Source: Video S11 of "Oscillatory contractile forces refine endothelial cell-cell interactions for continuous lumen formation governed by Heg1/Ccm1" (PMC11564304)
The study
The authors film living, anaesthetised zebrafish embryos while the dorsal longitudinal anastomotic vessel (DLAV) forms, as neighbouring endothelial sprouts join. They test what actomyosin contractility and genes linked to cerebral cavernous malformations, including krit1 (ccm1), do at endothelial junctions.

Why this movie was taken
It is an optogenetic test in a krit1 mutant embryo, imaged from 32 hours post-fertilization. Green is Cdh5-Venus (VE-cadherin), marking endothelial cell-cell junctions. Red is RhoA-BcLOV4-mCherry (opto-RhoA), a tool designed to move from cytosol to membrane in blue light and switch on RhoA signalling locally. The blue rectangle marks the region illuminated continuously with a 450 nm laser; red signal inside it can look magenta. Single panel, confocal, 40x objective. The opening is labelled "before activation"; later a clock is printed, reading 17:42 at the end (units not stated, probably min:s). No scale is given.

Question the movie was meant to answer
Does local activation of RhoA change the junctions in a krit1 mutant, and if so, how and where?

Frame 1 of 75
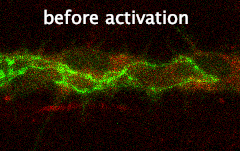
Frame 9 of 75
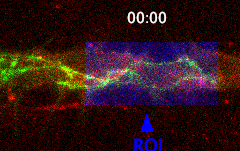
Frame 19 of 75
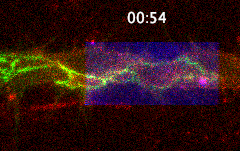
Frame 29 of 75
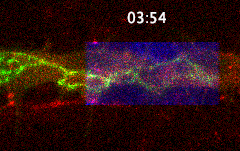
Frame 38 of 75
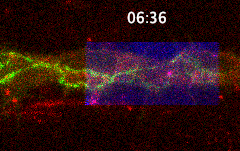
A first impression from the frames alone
Opto-RhoA overlaps junctions transiently across the boundary, then fades although the light stays on. Seen: before activation the Cdh5-Venus junctions show little opto-RhoA overlap. From 00:00 to about 02-05 min, junctions outside the light, and the lit contact continuous with them, carry clear overlapping opto-RhoA signal. By about 08:42 the same unlit junctions are again mostly VE-cadherin alone. Simple Venus bleed-through should be strongest in the first image, where Venus is brightest, yet overlap is low there. Known: BcLOV4 responds to blue light generally, so scattered or Venus-imaging light could reach it, and its membrane binding can decay under sustained illumination in a temperature-dependent way. Inference: the effective dose may be an early pulse reaching beyond the box, followed by loss of membrane binding or movement into clusters. The box would then not define the activated region, and the unlit neighbour would not be a dark control. Changed display gain after the first image is the main alternative.

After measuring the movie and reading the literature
Light-controlled RhoA spread past its box, then faded
In one movie, a light-switched RhoA tool meant to act inside a lit box appeared on one cell contact both inside and just outside the box, but not on two other stretches of junction, and faded within about six minutes outside the box and partly inside it although the light stayed on.

The limits come first. This is one embryo, one contact and one image before light; no control for light, bleed-through or temperature exists, and RhoA activity was not measured.

Opto-RhoA should leave the cytosol for membranes where blue light falls. By the 00:00 frame it was enriched on one contorted endothelial contact that crosses the left edge of the box, and the lit and unlit parts rose together (6 of 6 frames at 0-1.5 min above the first image for each). The unlit part was near its starting level by about 5-7 minutes. The lit part faded but stayed above its start (9 of 9 later frames).

The first reader's main worry was right: red display gain rose about 1.47-fold between the first image and 00:00. The levels are discrete, so counts can be recovered; background, a static red line and total vessel red then agree, and the rise remains: excess over nearby red 0.39 to 1.05 outside, 0.41 to 0.92-0.95 inside. Venus bleed-through is unlikely, because equally bright far-left junctions carry little red in the same early frames.

I tested whether ordinary change could produce the step. Among 83 later frame pairs whose green images differ as much, 0 matched the lit change and 3-4 matched the unlit one. So a focus or geometry shift is unlikely but not excluded, particularly outside the box.

Several results do not fit a simple picture. Lit junctions further right did not jump. Far-left junctions gained red later, at 5-8 minutes. The nuclei, which exclude the tool, looked less dark after light-on on both sides of the edge, as expected for membrane binding, but the second did not recover. Bright-spot area did not grow over the fade, so movement into clusters is unsupported.

The likeliest biology, inferred, is that cells at this contact straddle the edge and carry activated protein past it by cytosolic diffusion, as shown for BcLOV4 in cultured cells. Scatter and Venus excitation remain possible. BcLOV is reported not to sustain activation at 37 C; here no imaging temperature was found, and the contact also changed shape, so the cause of fading is open.

Fig. 5G already draws both features, with a marker and dots outside the ROI and none at 11:42 or 17:42, while the text speaks of local, continuous activation. What remains is a caution: the box may not mark the activated region, and the neighbouring unlit junction is not a safe dark control.

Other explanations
1. Display gain alone: found (1.47x) but insufficient, since decoded counts still show slope x1.9 and excess x2.7. It exaggerates what the eye sees. 0.05.
2. Venus bleed-through: slope is lowest in the first image, and bright far-left junctions have about 0.2 when the contact has about 1.0. 0.03.
3. Focus or stack-range shift at frame 1, then changing overlap of cell edges as the contact straightens: green correlation is only 0.90 (adjacent frames 0.97), 3-4 of 83 matched pairs reach the unlit change, and the later far-left rise shows that junction red can change without a light step. Against: total red and green pattern nearly unchanged, 0 of 83 for the lit part. 0.2 as main cause of the rise; higher (0.35) as a cause of the fade.
4. Scattered 450 nm or Venus-laser activation instead of diffusion: cannot be separated; imaging lines are not in the text, only a citation. Absence at far-left and right junctions argues against a uniform field unless expression is uneven. 0.3, overlapping with the best explanation.
5. Bleaching as cause of fading: cytosolic red barely fell by 8.7 min. Low.
6. Movement into clusters: not supported in bulk. Bright-spot area fell from 263-328 px at the start to 66-153 at 7-9 min, although this threshold also catches bright junction at the start.

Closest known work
Nearest: PMC9308134 (opened): BcLOV4-mCherry in cultured cells spreads beyond a lit ROI, mainly by cytosolic diffusion in the first seconds. Same principle; different in pulses, cell culture and no junctions.
PMC10393062 (opened): endothelial opto-RhoGEFs with iLID; states that BcLOV is temperature-dependent and does not allow sustained activation at 37 C, citing Benman et al. 2022, not returned by my searches.
PMC10054466 (opened): BcLOV4-phosphatase in Ciona; the passages read report no spread or fading.
PMC4480008 (abstract only): 488 nm scatter in zebrafish larval brain.
Left as new: one in-vivo instance at a zebrafish endothelial contact, with a time course.

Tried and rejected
Gain as sole cause; bleed-through; bleaching. Exponential fits: unlit tau 7.5+-5.1 min is unconstrained, lit 2.3+-0.7 min with a non-zero floor, so no claim of different rates. Nuclear-hole recovery is weak or absent, so not used for the fade. Bulk clustering not supported. Values after 09:00 not used because background steps at frame 46. In the right lit region, slope (1.30 at 15.6-17.7 min) is unreliable, likely from bright spots.

